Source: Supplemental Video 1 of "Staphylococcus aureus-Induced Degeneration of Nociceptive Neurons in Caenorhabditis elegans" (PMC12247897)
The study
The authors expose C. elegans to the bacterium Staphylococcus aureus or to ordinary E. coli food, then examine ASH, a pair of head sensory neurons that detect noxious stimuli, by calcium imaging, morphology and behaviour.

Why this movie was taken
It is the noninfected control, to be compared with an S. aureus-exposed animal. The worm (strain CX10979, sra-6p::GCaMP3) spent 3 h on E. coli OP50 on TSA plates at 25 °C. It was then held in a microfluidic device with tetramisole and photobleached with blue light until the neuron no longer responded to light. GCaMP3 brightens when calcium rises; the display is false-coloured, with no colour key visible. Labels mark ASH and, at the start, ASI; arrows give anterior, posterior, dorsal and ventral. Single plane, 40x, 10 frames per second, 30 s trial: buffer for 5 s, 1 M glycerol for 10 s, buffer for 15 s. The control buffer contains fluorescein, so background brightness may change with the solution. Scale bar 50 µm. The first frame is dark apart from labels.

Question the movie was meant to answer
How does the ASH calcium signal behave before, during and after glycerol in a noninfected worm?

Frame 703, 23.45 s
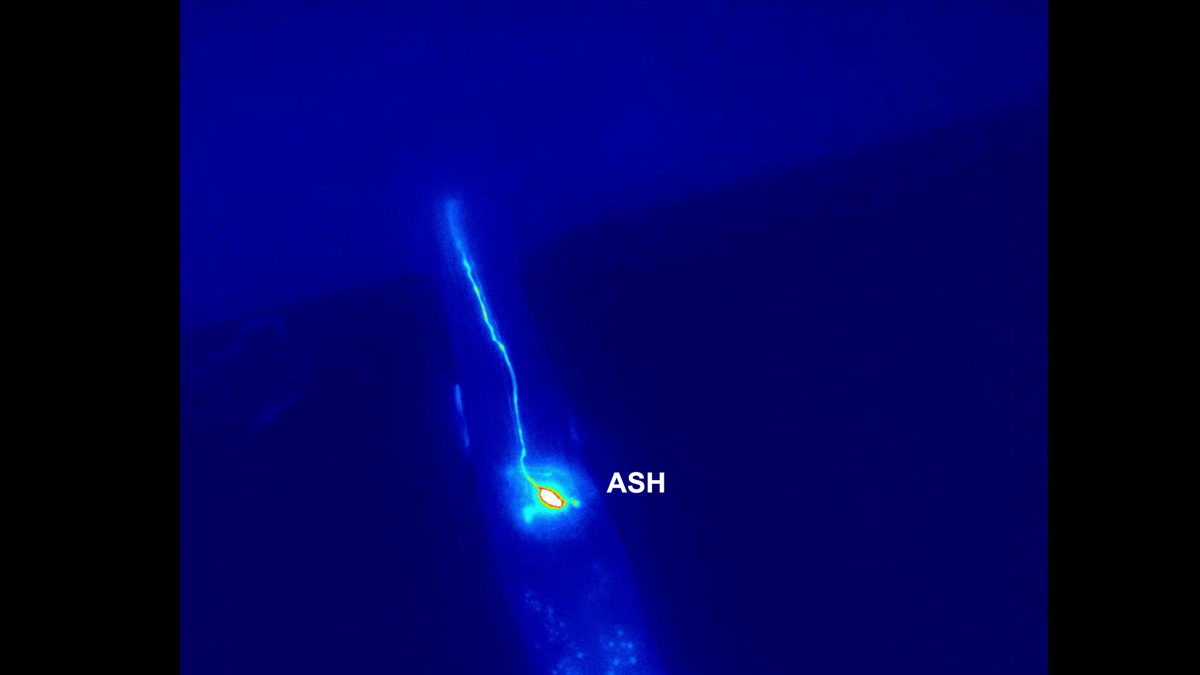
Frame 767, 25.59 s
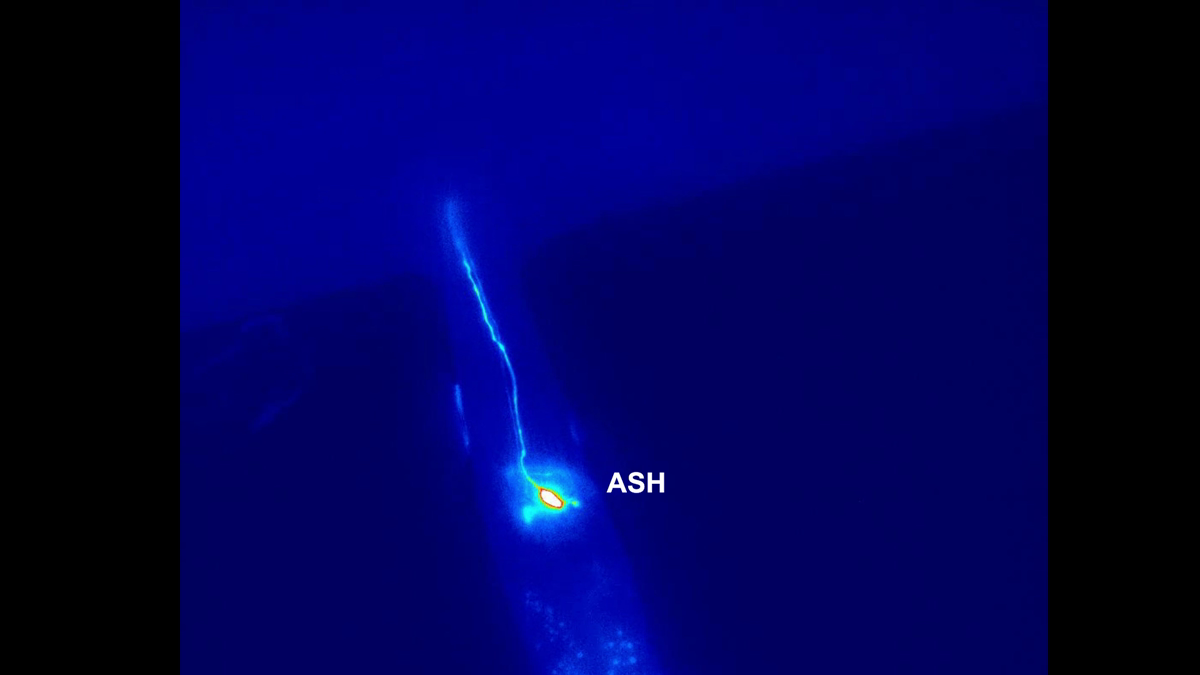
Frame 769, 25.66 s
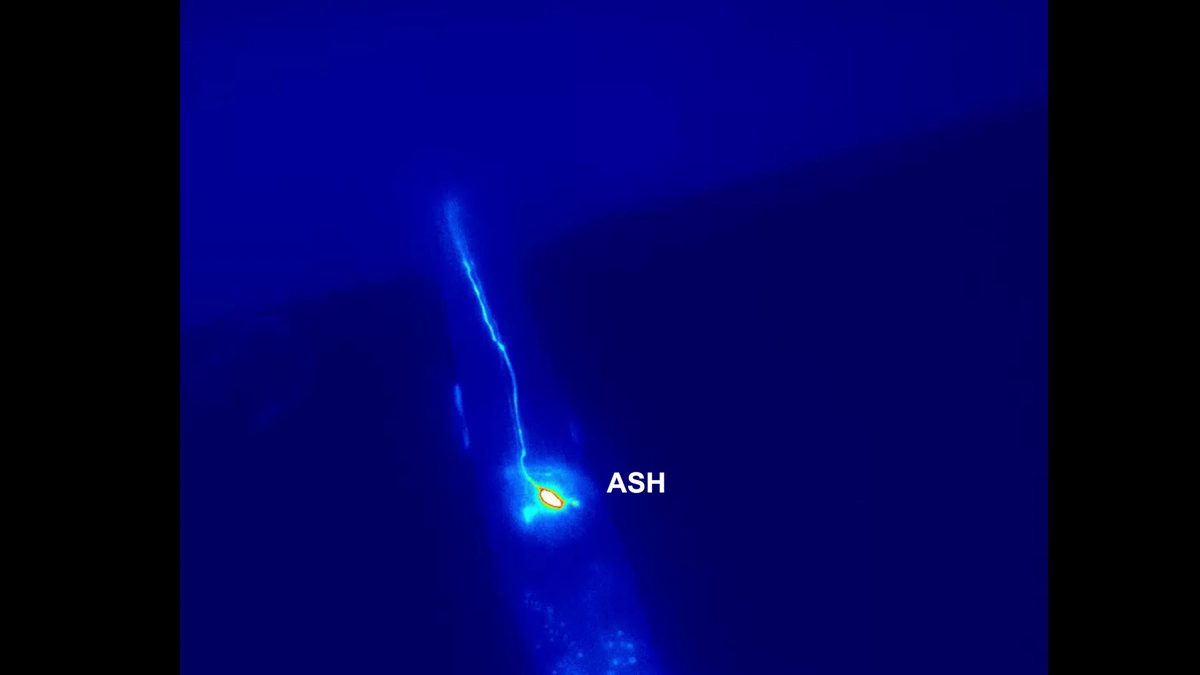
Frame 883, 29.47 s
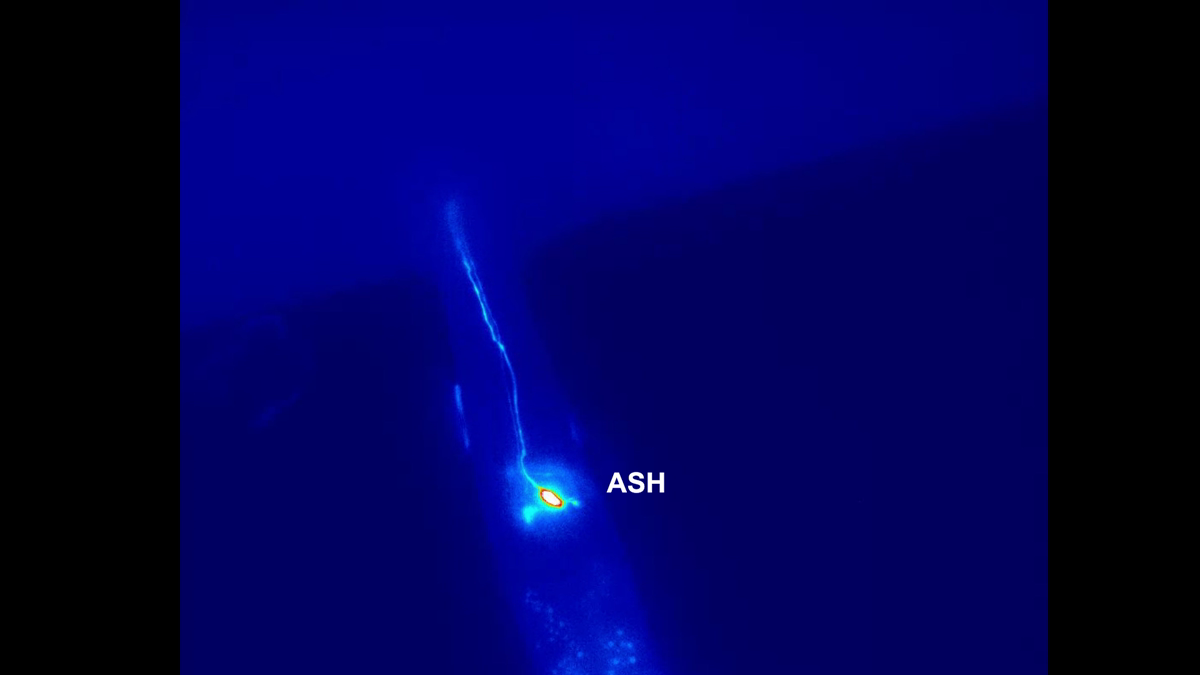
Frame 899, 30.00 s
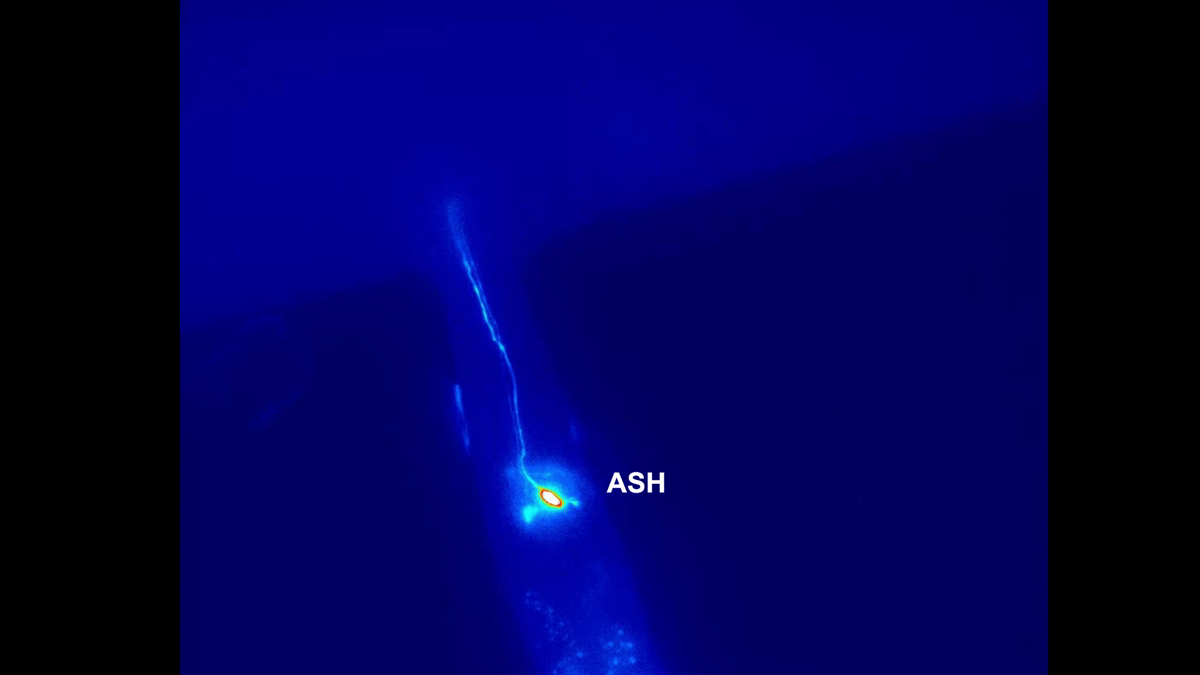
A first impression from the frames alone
ASI probably gains calcium after glycerol washout while ASH is still recovering. Frames: from about 20.6 s the body labelled ASI stands out more strongly. By 23.99-27.43 s it is clearly brighter than at 0.20-5.41 s, although the ASH glare around it is shrinking. It looks a little weaker again by 29.47-30.00 s, which would suggest a broad transient, but this is judged by eye. Gut granules and head position hold steady, so drift or lamp change is unlikely. Known: ASI is a chemosensory neuron, and active ASH has been reported to suppress ASI's response to food signals (PMC5931959, cited in the notes). Inference: ASI could be released from ASH-driven inhibition, could respond directly to buffer return or glycerol removal, or could have risen earlier under the glare. The background treats ASI only as a labelled neighbour, so a delayed response in the opposite direction to ASH is not explained by it.

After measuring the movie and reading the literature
Neighbour neuron brightens late, after glycerol is washed away
In the one control worm filmed, a dim cell labelled ASI, and a second thin fibre beside the ASH fibre, begin to brighten about five seconds after glycerol is washed off while the pain-sensing neuron ASH is fading; it looks like a real delayed calcium rise, but whether the glycerol caused it is untested.

ASH detects noxious stimuli; ASI is a nearby sensory neuron concerned with food and growth, and the authors label a dim body beside ASH as ASI. The first reader thought ASI brightened after glycerol was washed away. The limits come first: this is one worm and one trial, shown in false colour, with no buffer-only control, and the only other movie does not show it.

The difficulty is that ASH becomes so bright that its halo covers ASI. I inverted the false colours and compared ASI with spots that carry only halo. Until 19 s ASI follows the halo closely. Then they part: the halo keeps falling while ASI stops falling at 20 s and rises. This does not depend on the inversion, because the green value in the picture goes 212, 229, 245, 251 between 20 and 26 s while a flank goes 113, 98, 84, 78. At equal halo, ASI is 255 as ASH rises and 328 as it declines. The excess starts near 20.3 s and reaches about half of ASI's resting contrast by 30 s, still creeping upward.

A second, thinner process beside the ASH dendrite also brightens late: its excess over the opposite flank goes from about 19 to 32 units while the ASH dendrite fades. The gut is still and the ASH shift is mostly over by 10 s. I infer a calcium rise in a second sensory neuron, probably ASI.

Some measurements pull the other way. Raw ASI after washout (320-323) is barely above its level inside the glycerol halo (316). The blob's edges rise less, one only from 22.4 s. The thin process had crept up somewhat before 20 s. In the infected worm the faint body behind ASH shows no rise (contrast 70-72 before, 52-61 after), although drift, label position and condition make that a poor test.

The cause is untested. ASH is known to suppress ASI's nutrient responses (PMC5931959), and ASI rises as ASH starts to fall faster, so release from inhibition is attractive; but I cannot show that ASI was suppressed, and glycerol removal, light or a spontaneous event could each do it.

The source paper measures only the ASH soma. ASI can stay active after food is removed (PMC12854193), but there the rise begins with the stimulus. I found no report of a delayed ASI rise after osmotic washout; Guo 2015 could not be opened. Tracing ASI in the authors' raw control recordings would settle whether it repeats.

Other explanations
1. ASH glare or scatter (about 5%). For: ASH is very bright and clipped. Against: glare falls at every reference while ASI rises; matched-glare maps isolate the blob; three glare spots stay within +/-8.

2. Colour-map distortion (<5% for the rise; likely affects its size). For: ASI sits near the compressed cyan corner. Against: the native green value itself falls then rises, and the second process, in a less compressed range, agrees.

3. Focus or movement (about 7%). For: single plane; ASH moves about 3 px; axial focus was not measured directly. Against: the move is mostly over by 10 s; the gut is laterally stable; fitted blob width goes 5.5 to 6.3 px while amplitude goes 91 to 182, so it does not simply sharpen.

4. Contralateral ASH or another cell (about 15-20%). For: blurred blob, identity rests on the label. Against contralateral ASH: it should follow ASH kinetics.

5. Spontaneous ASI event, or slow response to blue light or fluorescein change (about 25%). For: n=1, no buffer-only trial, no repeat in the other movie. Against: only that it follows washout.

6. Rise began earlier under the glare (about 15%). For: process asymmetry creeps from 10 to about 20 before 20 s. Against: ASI residual is flat until 19 s, though the cyan compression could hide a small rise.

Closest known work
Nearest paper opened: PMC5931959 (Sci Rep 2018; text read in part; figures not viewed). Same: ASH activated by noxious salt suppresses ASI calcium responses, shown by ASH ablation and ASH channelrhodopsin; it lists the same sra-6p::GCaMP3 strain. Differs: ASI is imaged with nutrient broth as stimulus; no ASI rise after washing off a noxious stimulus in plain buffer is described in the text read. What is left as new: the late ASI rise itself, in one worm.

PMC12854193 (eNeuro 2026; passages read). Same: ASI calcium is slow and persists at least 15 s after the stimulus. Differs: OP50 supernatant, and the rise begins during it.

PMC10050701 (passages read): ASH/ADL/RIM feedback in glycerol avoidance, cites Guo et al. 2015 for ASI inhibiting ASH; no ASI glycerol response in the passages read.

Not opened: Guo et al. 2015 (Nat Commun, reciprocal ASH-ASI inhibition), probably the nearest relative, not found in the open collection; PMC4313814, not in the open collection. Either could contain an ASI off-response.

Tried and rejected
Glare-only, colour-clip-only and drift explanations. Gaussian-plus-radial-glare fit: gave a fitted ASI amplitude falling from 141 to about 82 during peak glare, which could be read as ASI suppression; I attribute it to cyan compression and do not claim suppression. Nerve-ring and dendrite pixels as glare controls: rejected because they carry ASH's own signal. First tracking attempt in the infected movie hit its search-box edge and was redone. Transient shape with decline by 30 s: rejected. Not run: alternative training windows for the glare regression beyond 4.3-9 s, and a direct sharpness test of axial focus.

